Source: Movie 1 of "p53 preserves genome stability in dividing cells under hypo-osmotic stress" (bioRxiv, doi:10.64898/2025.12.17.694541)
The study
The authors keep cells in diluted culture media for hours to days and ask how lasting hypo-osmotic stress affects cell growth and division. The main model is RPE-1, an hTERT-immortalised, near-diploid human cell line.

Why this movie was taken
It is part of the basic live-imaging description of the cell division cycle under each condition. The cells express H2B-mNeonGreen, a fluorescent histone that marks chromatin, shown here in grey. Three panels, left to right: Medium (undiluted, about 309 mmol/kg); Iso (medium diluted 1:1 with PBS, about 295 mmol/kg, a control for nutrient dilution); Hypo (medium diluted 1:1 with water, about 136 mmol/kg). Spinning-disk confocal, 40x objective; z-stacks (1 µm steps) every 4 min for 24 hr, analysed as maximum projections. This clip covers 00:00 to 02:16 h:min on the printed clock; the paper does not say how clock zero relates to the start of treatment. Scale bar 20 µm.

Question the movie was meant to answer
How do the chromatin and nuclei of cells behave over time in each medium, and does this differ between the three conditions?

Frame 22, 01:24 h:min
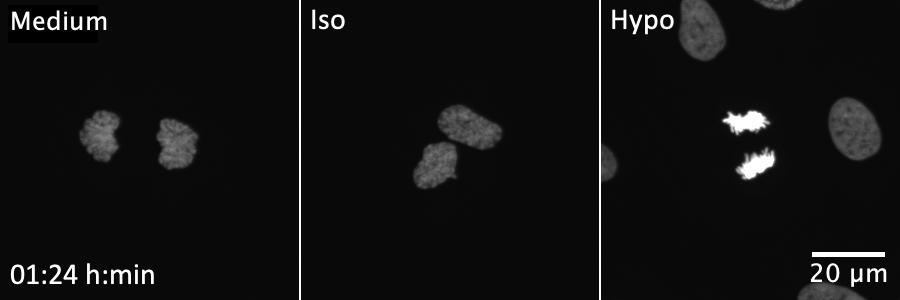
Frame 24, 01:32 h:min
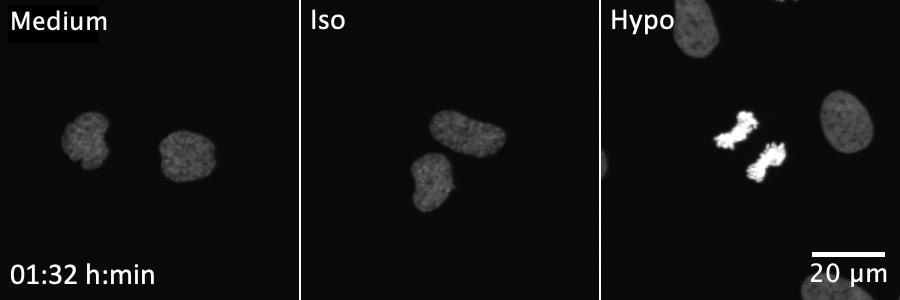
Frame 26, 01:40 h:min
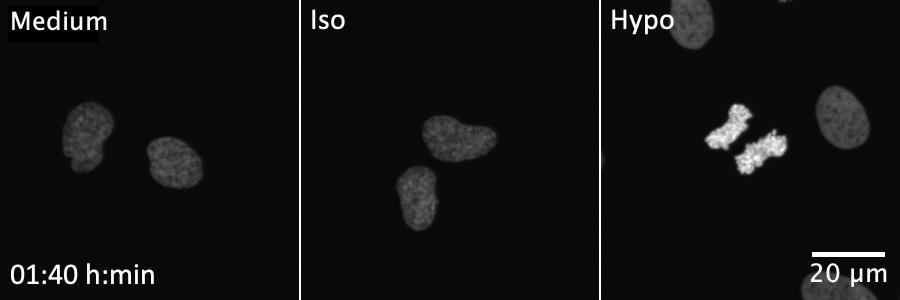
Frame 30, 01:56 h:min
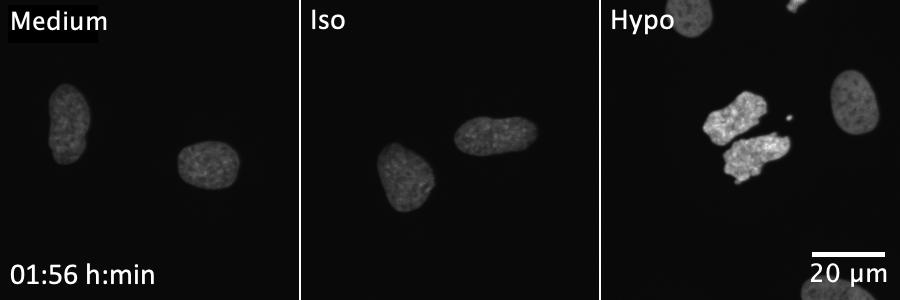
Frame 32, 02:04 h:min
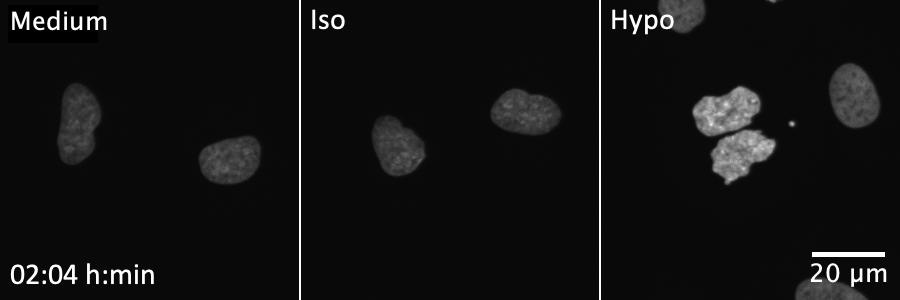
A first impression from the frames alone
A chromatin knob seems to detach from a telophase chromosome mass, after decondensation has begun. Seen: the sister set carries a stalked knob at 01:36 and 01:40. By 01:44 the knob is gone and a compact H2B-rich body of about 1.5 µm lies within about 2 µm of the same spot. It almost touches the nucleus at 01:48 and then moves several µm away. Established: micronuclei usually come from chromatin that lags or misaligns and never joins the main mass, and the envelope normally seals over the chromatin within about 10-15 min of anaphase onset. Inference: this piece was in contact with the mass 16-20 min after onset or later and then left. That would be late expulsion, perhaps of an acentric fragment or weakly tethered arm pushed by midzone microtubules or left outside a patchy envelope. Continuity between knob and body rests on 4-min sampling, so chance overlap in projection remains possible.

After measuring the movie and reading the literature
Chromatin knob vanishes as a micronucleus appears nearby
In one human cell dividing in diluted medium, a small knob on a daughter chromosome mass disappears just as a micronucleus appears about 2 µm away, but the images cannot show that the knob broke off, and a stray chromosome the authors already marked in this cell is a simpler source.

The claim needs one test that these files cannot give: a z-stack or faster movie showing knob and body joined, then apart. Without it, what follows concerns one event in one cell, 1 of 3 complete divisions in the movie and the only Hypo one.

When a cell divides, a lagging chromosome may join a daughter nucleus or end up in a small extra one, a micronucleus. The first reader proposed that here chromatin already on a daughter set came off late.

What is seen is sound. A knob stands on the lower set at 01:36 and 01:40, at the same place once the set is registered. At 01:44 it is gone and a free histone-bright body lies 1.6 µm from the nearest set. The body comes within 0.8 µm, then is 6.1 µm away by 02:00, and lasts through all nine remaining frames.

That the knob became the body is not shown, and several measurements speak against it. The body is 2.4 µm from where the knob should be and then moves independently of the set. A tongue of chromatin stands close to the knob's place at 01:48, as if the knob had sunk back. No thread joins body and nucleus. Brightness cannot decide.

Tracing backwards, the knob maps within a pixel onto an ordinary arm-like prong at 01:32, so it looks like part of the set. This allows late detachment, but prongs commonly vanish: at least eight other detections in this cell were not followed by a body.

A simpler source exists. At 01:20 a free laggard lies in the midzone with 80-93% of the body's brightness, though only 69-87% by a stricter measure and with a lower peak. I first thought it travelled along the set and became the knob. Registration weakens that: the only intermediate lies about 4 µm from the knob's precursor. I still favour the laggard as the source of the micronucleus (about 67%), with or without the knob, over detachment (about 25%).

The authors draw the same link: Figure 1A labels laggard and micronucleus in this cell and omits the knob frames. Supplementary Figure 1 shows no such event.

The nearest paper opened, PMC12857182, shows acentric DNA coming loose during mitosis in half-strength medium, with some later in presumed micronuclei. Only the late timing would be new, and it is unproven. Movie 5 cannot resolve it. Mechanism is untested.

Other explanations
(a) True late detachment of chromatin that belonged to the set (the first reader's reading), 25%. For: the knob traces back as part of the set, disappears in the frame in which the body appears, about 2.4 µm away, with compatible though poorly constrained flux. Against: the five points in observation_details, no resolved thread, and an independent laggard available as source. (b) Other, 8%: body from a source not seen, or debris or artefact. Against debris or artefact: tracked in 9 of 9 frames with steady flux beside the dividing pair, and shown by the authors as a micronucleus. Percentages are judgement. Cause and mechanism (acentric fragment, weak tether, midzone push, patchy envelope) are untested: no centromere, tubulin or envelope marker, no z-stack.

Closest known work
Nearest: PMC12857182 (opened in passages): live imaging in hypotonic 0.5x medium; acentric extrachromosomal DNA untethers throughout mitosis, some later in presumed micronuclei. Same: near-identical treatment and outcome. Differs: COLO320DM cancer cells, ecDNA rather than a chromosome-set knob. Left as new: only the timing, separation after contact lasting to 16-24 min after anaphase onset, which is not established here. PMC3206950 (opened in passages): interphase nuclear buds on a chromatin stalk give micronuclei, driven by blebbing. PMC6505630 (opened in passages): laggards and fragments form micronuclei at mitotic exit. PMC8629432, PMC10082326 (search abstracts only): correction of laggards in anaphase.

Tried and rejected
Laggard -> nub -> knob chain, my first best explanation: registration puts the nub about 4 µm from the knob's precursor, so it was demoted. Flux as an identity test: too sensitive to centring. Tether at frame 28: not found after blur subtraction. The automated prong count that crashed was rerun; its late Medium and Iso counts reflect fading below threshold and were not used. In Iso a spike on one daughter shrinks but stays attached. Movie 5: too coarse. Not possible with these files: z-stacks, faster sampling, envelope or centromere markers. Nine literature searches showed no detaching telophase knob in titles or abstracts.

